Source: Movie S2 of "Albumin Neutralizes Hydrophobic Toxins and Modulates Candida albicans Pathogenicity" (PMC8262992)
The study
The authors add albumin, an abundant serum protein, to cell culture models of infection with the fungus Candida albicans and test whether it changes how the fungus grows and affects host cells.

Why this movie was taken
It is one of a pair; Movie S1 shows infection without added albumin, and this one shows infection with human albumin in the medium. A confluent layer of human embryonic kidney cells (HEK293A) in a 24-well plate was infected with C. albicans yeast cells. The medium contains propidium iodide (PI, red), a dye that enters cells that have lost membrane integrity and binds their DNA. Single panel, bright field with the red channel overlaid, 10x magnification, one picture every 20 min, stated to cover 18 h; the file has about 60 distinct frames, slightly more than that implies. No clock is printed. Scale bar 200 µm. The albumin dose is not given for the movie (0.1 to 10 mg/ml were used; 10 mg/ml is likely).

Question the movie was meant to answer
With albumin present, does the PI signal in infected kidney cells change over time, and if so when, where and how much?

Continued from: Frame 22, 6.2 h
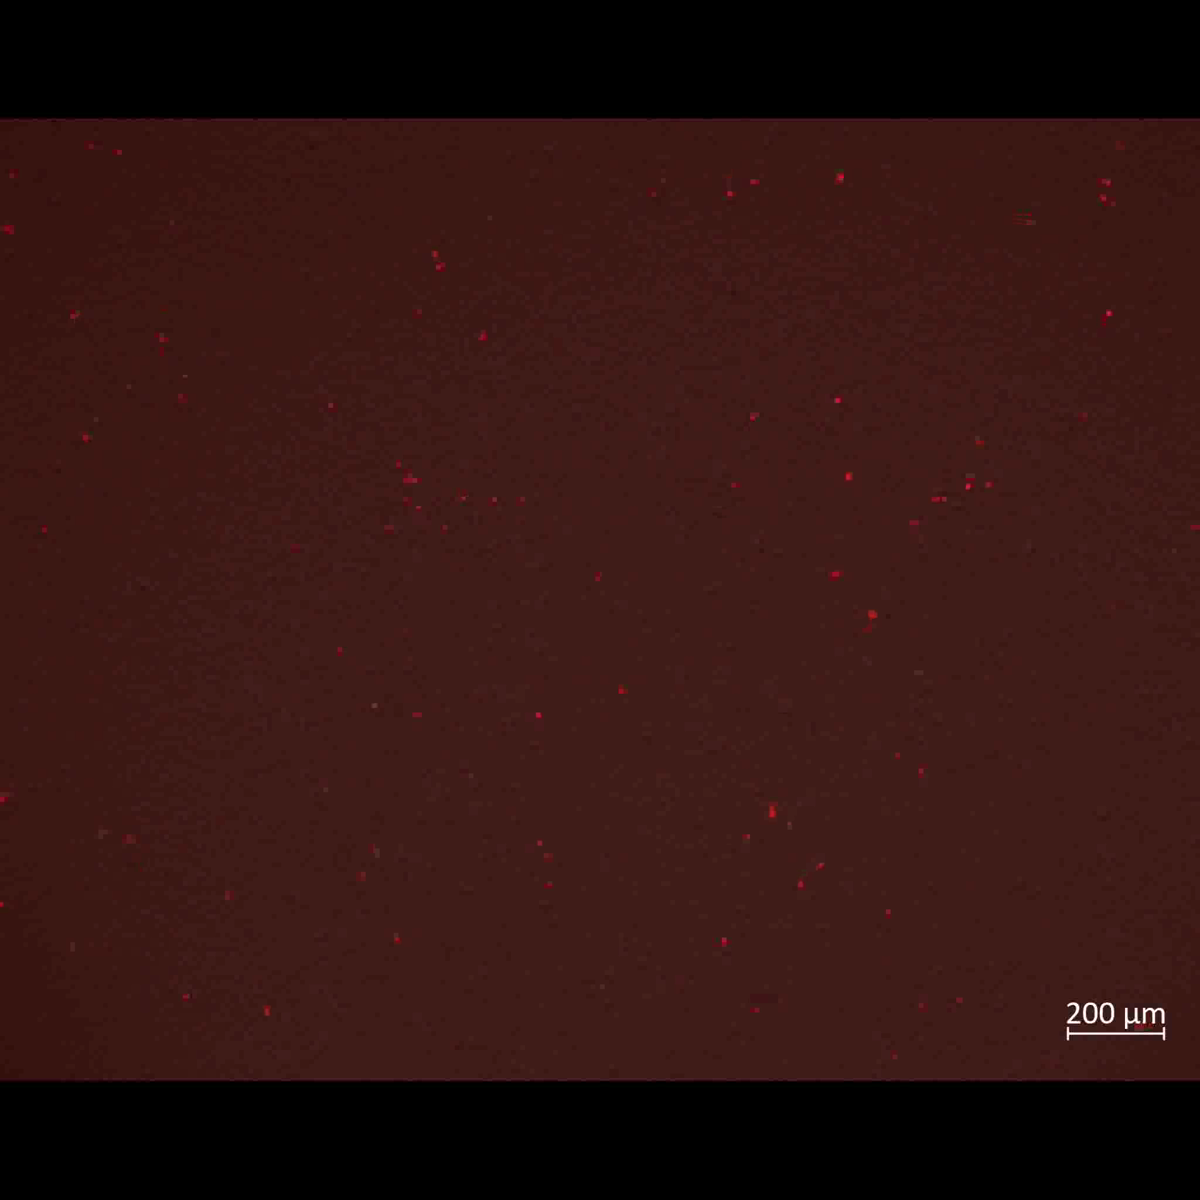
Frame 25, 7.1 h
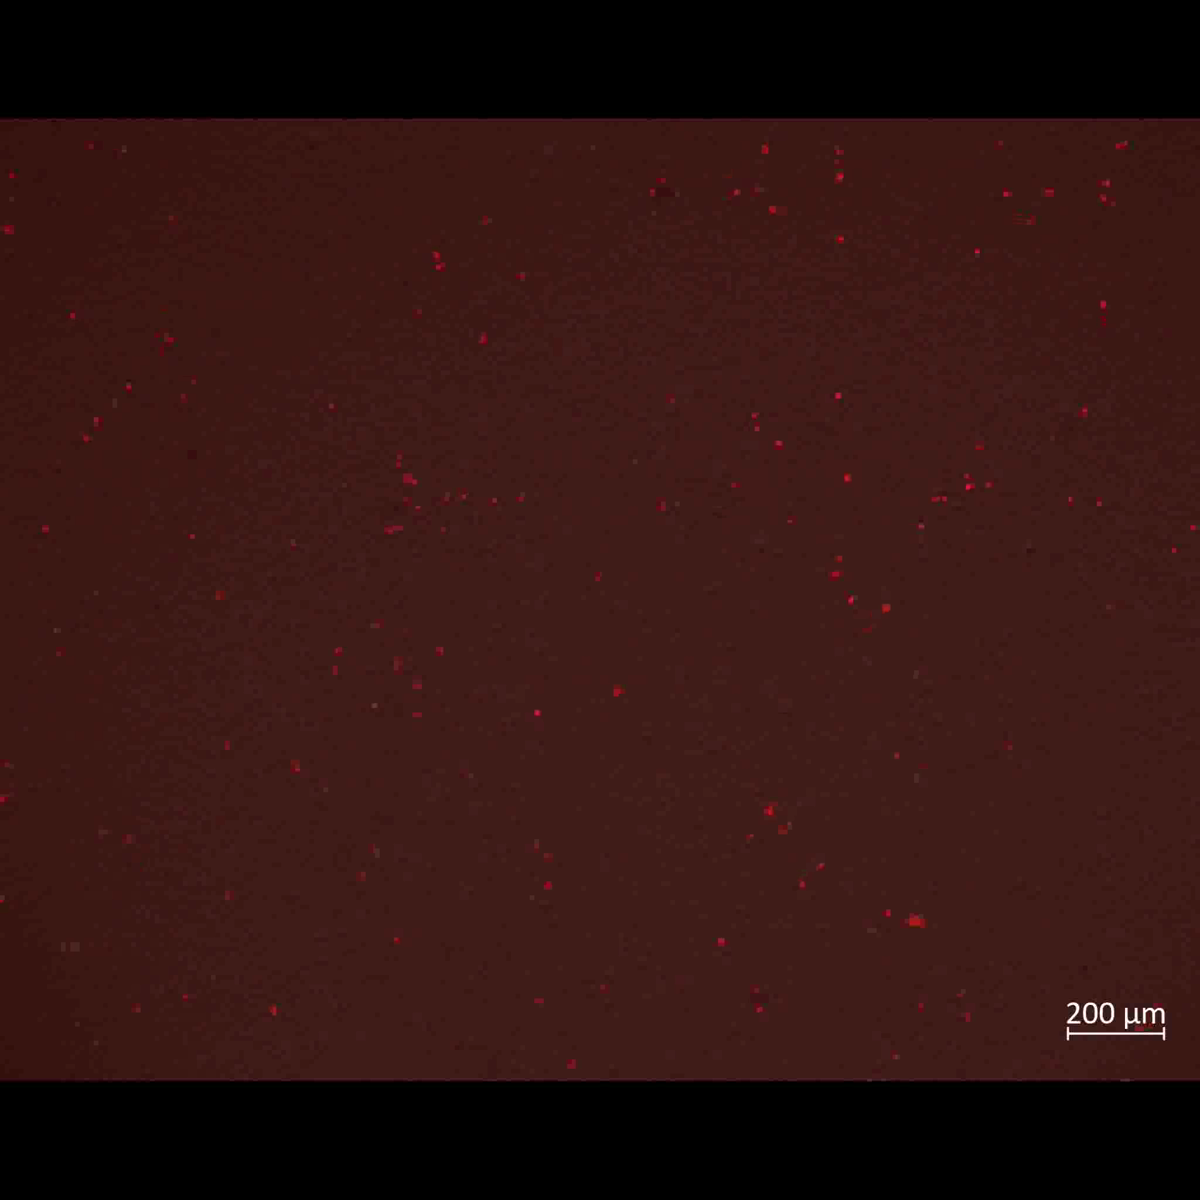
Kidney cells keep losing membrane integrity at the faster pace: PI-positive points rise from about 80 to roughly 130 in under an hour, yet most of the sheet still excludes the dye. Nearly all earlier stained cells persist, so the rise reflects new deaths, added at a fairly even 10-20 cells every 20 minutes.

Damage spreads more by starting new foci than by enlarging the first one. The older 300 µm patch gains only a few cells, while a second loose patch of seven or eight forms over about 200 µm from what were three scattered cells. Two cells stain beside an older pair, making a short chain, and several more join along one margin. Such a pattern fits many separate fungal cells maturing at similar times, each probably injuring nearby cells through hyphae or candidalysin, though no filaments are resolved.

A bright body about 40 µm wide appears abruptly by 6.8 h beside an older dead cell. It is too large for one nucleus, so it is probably a clump of dead cells, dying together or drifting in.

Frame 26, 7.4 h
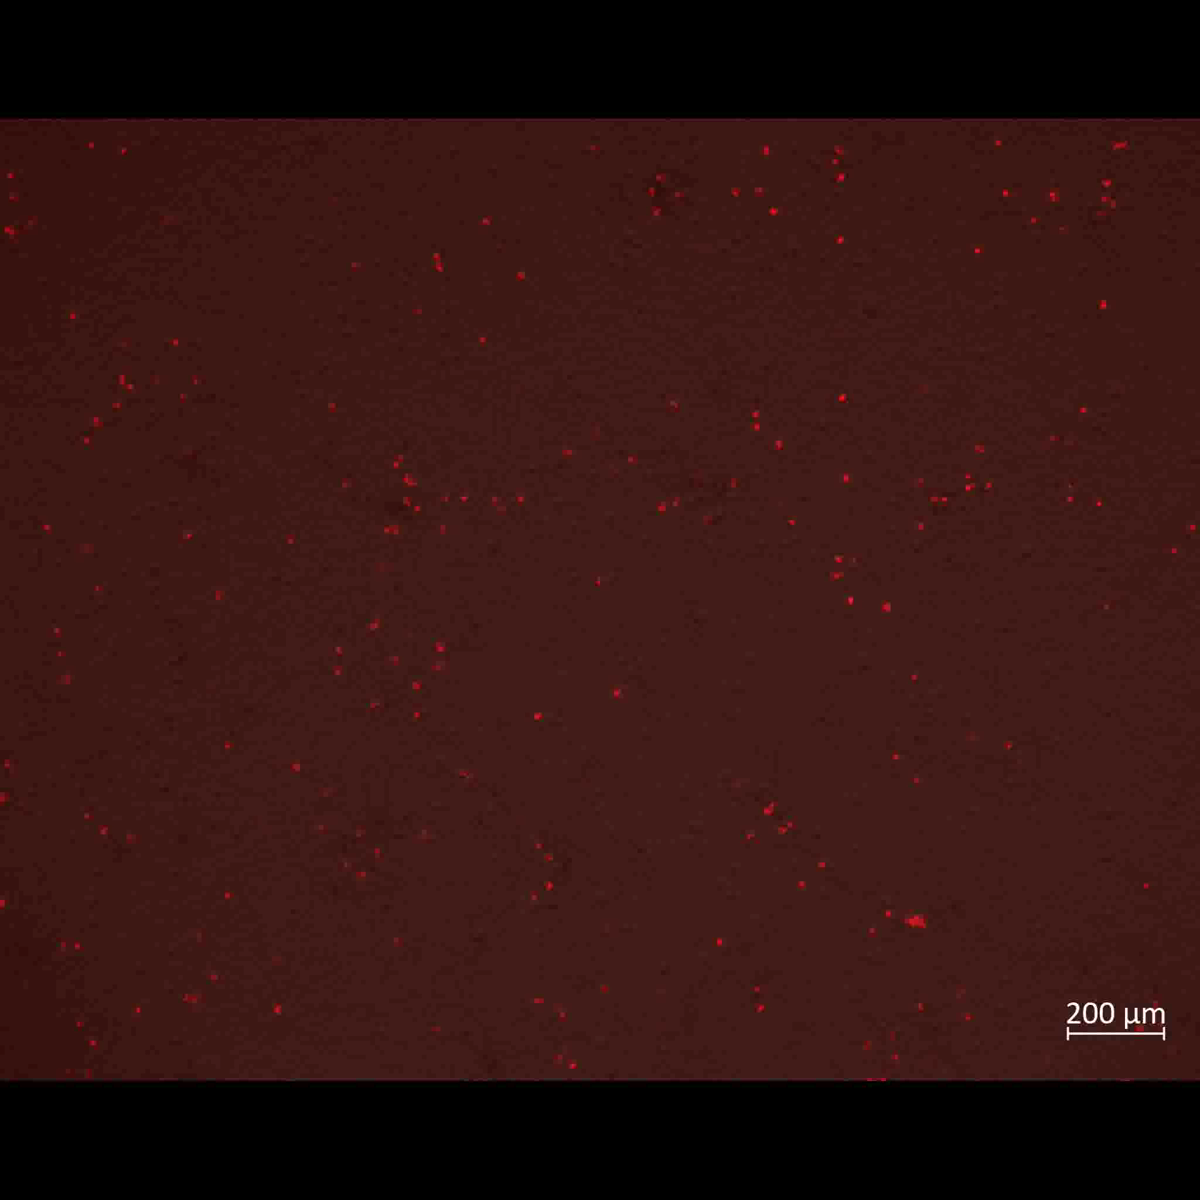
Kidney cells keep dying: PI-positive points stand at roughly 175-185, up from about 130 twenty minutes earlier, though the great majority of the sheet still excludes the dye. Most of this jump is not new death in 20 minutes. The compressed image is refreshed here and reveals faint cells that probably stained over the preceding hours; averaged since 3.8 h, losses run at about 40-45 cells per hour.

The newly seen cells are again mostly local. Four or five faintly stained cells surround an older pair, forming a third loose patch about 200 µm across, and two more join a small group around a dark body. Elsewhere single cells stain far from any focus.

Dark, rough texture now marks several of these foci, and it too may have built up unseen. It could be rounding, dying cells or tangled fungal growth, and filaments remain unresolved, so hyphal injury is still an inference. The large bright body stays in place and is only slightly larger, which fits a settled clump of dead cells.

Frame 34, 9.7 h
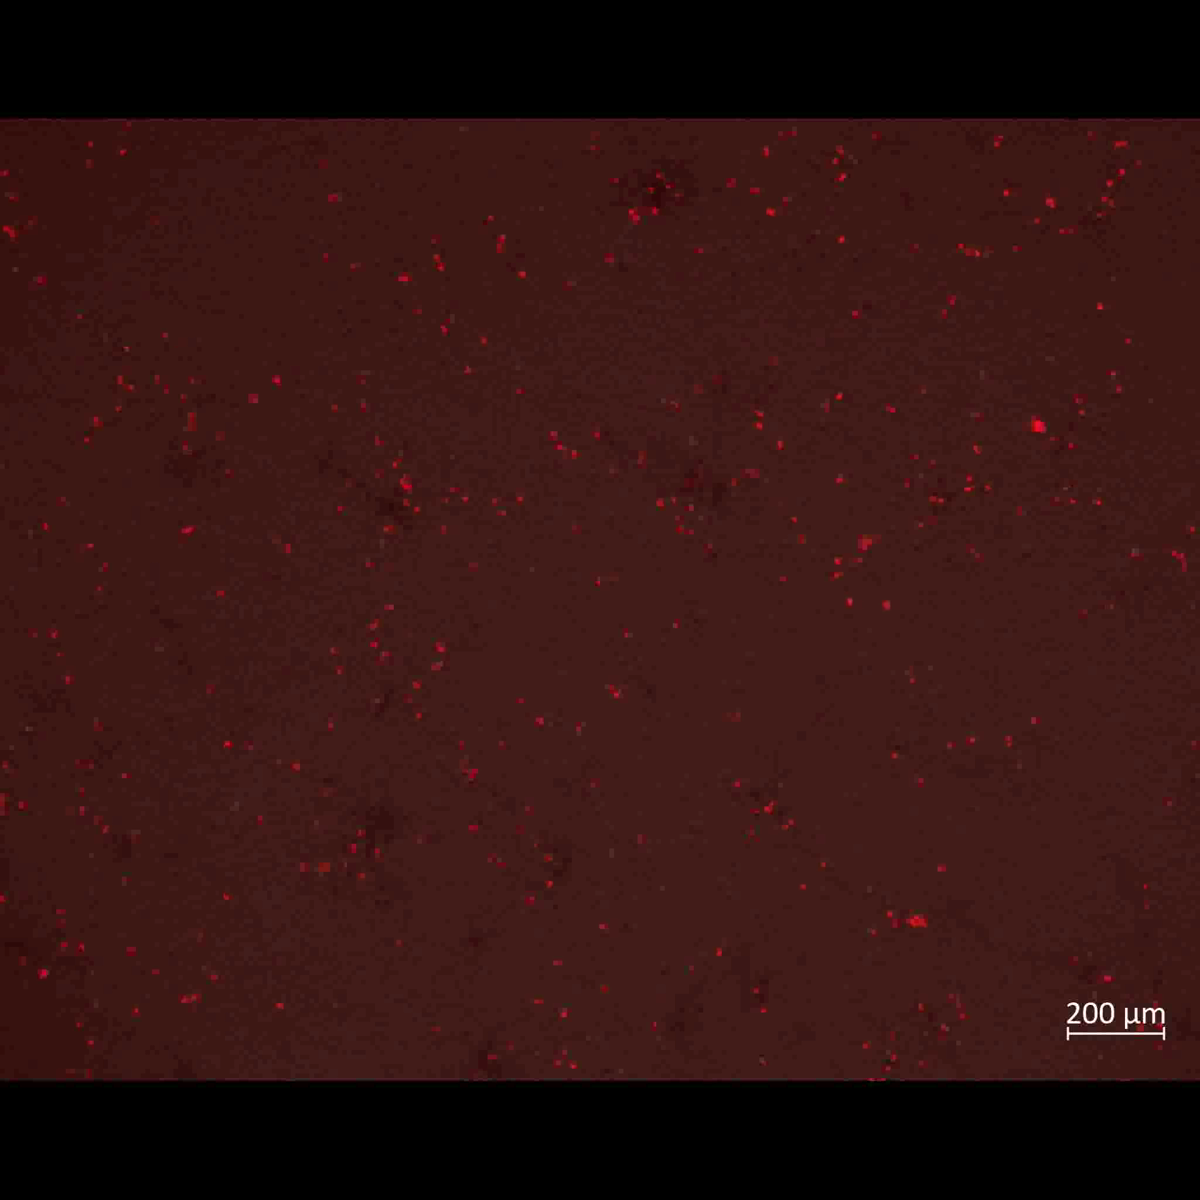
Kidney cells are losing membrane integrity faster: PI-positive points rise from about 175-185 to roughly 320, an average of about 60-65 per hour against 40-45 before, with the gain steepening after about 8 h. Most of the sheet still excludes the dye.

The dark, rough patches are also clearly growing and multiplying. One widens from about 80-100 to 150 µm, and others gain ragged, branching edges, especially after 8.6 h. Dying cells alone would be expected to stain as they spread, yet these patches contain only scattered PI, so they are probably hyphal microcolonies extending over or between kidney cells; single filaments remain unresolved. Fungal spread and cell death thus accelerate together, which fits hyphae as the cause of injury. That many cells in the patches still exclude PI would fit albumin binding candidalysin, but also the usual lag between invasion and damage (PMC9246882).

Cells still die both at patch edges and far from them, and a row of three or four forms around one older dead cell. A large bright body appears by 8.9 h and strengthens by 9.4 h, when a second appears; both are probably clumps of dead cells.

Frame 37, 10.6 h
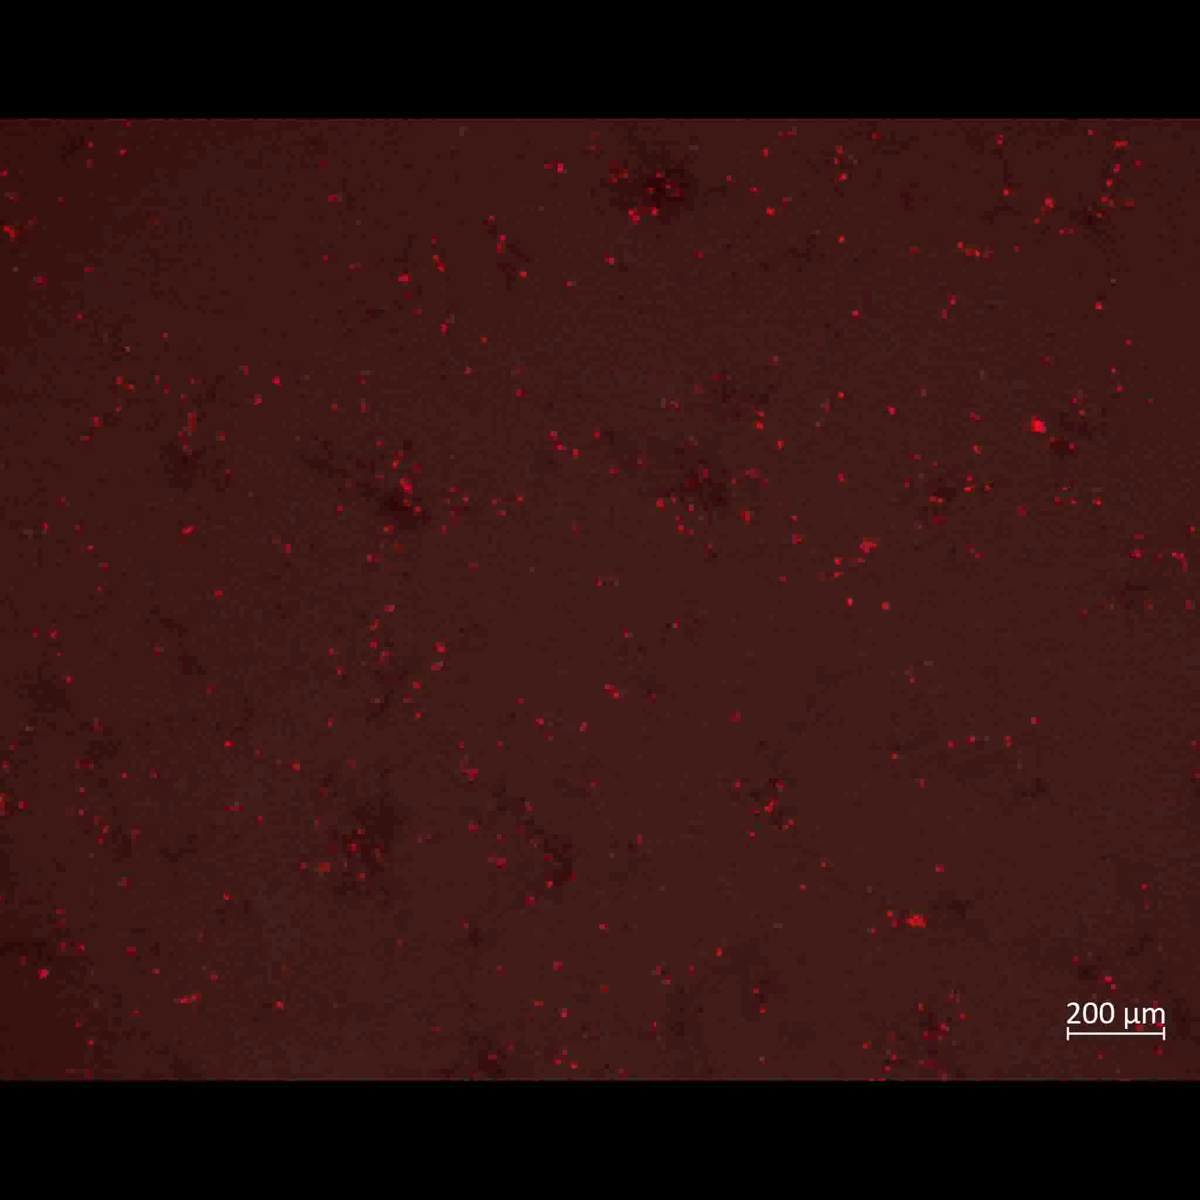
Fungal growth and kidney-cell death both continue. The dark, probably hyphal microcolonies darken, widen and multiply, while PI-positive points rise from roughly 320 to about 360, and most of the sheet still excludes the dye. The largest colony reaches about 170-180 µm, and a new one about 100 µm wide emerges by 10.3 h beside a bright clump of dead cells. Another darkens and lengthens, mainly by 10.6 h, and smaller ones appear where the sheet looked clear. Death seems slower than before, but faint stained cells are easily lost in the compressed image, as they were before 7.4 h, so a real slowing cannot be claimed.

New PI uptake is enriched in and around these colonies: several cells stain within two large ones, and one beside a third stains clearly at 10.6 h. About half of the newly stained cells nevertheless lie in the sheet between the darkest patches. The enrichment favours injury by contact or over short range, with thin unseen hyphae perhaps injuring the rest, although toxin acting farther away is not excluded. Albumin could restrict free candidalysin in this way, but tight hypha-to-cell delivery would look the same.

Older stained cells and both bright clumps stay in place, so there is little sign of detachment.

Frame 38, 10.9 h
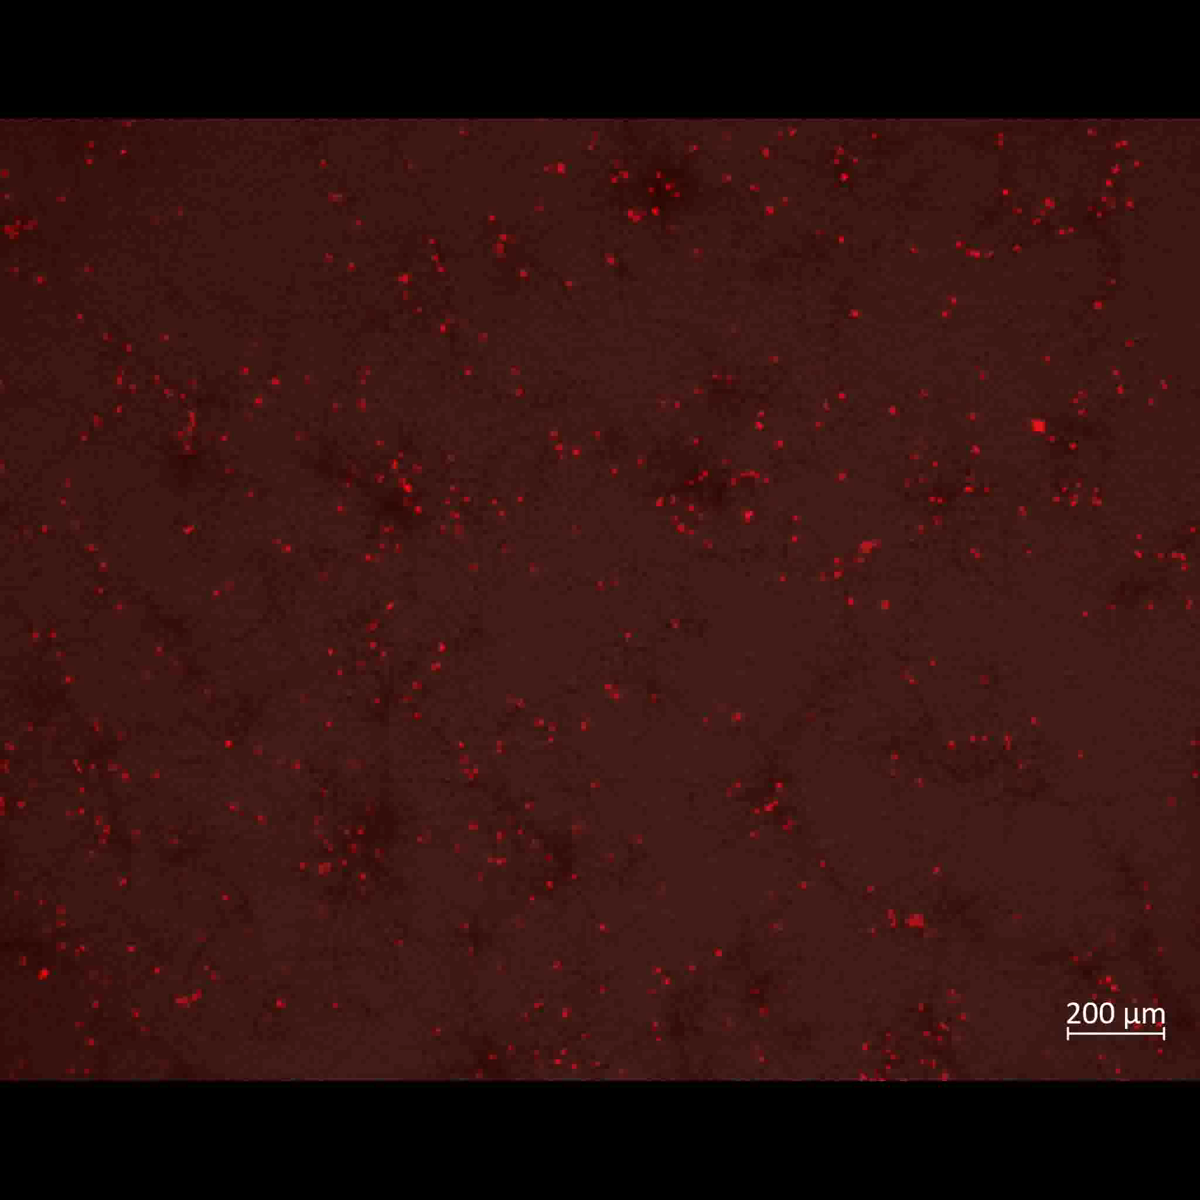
The fungus now looks less like separate colonies and more like a network spreading through the kidney sheet. Dark, feathery strands radiate from several microcolonies into areas that looked clear, some reaching 200-300 µm and approaching neighbouring colonies. This strengthens the case for hyphae or hyphal bundles over dying cells, because the strands carry little PI along their length. The compressed image is refreshed here, so this reach built up over the past hours rather than in 20 minutes.

The same is true of cell death. PI-positive points now number roughly 480, about 120 more than at 10.6 h, and most of these must have stained unseen since 7.4 h. Averaged from then, about 85 cells per hour lost membrane integrity, twice the rate before 7.4 h, so death accelerated while the fungal network formed. A group of about four beside a colony is now seven or eight, and another near the lower margin also fills in.

Most cells near the strands still exclude PI, so hyphal presence alone does not rapidly permeabilise them. In other cell lines hyphae can cross host cells without breaching them at first (PMC9246882). Albumin restraining candidalysin would also fit.

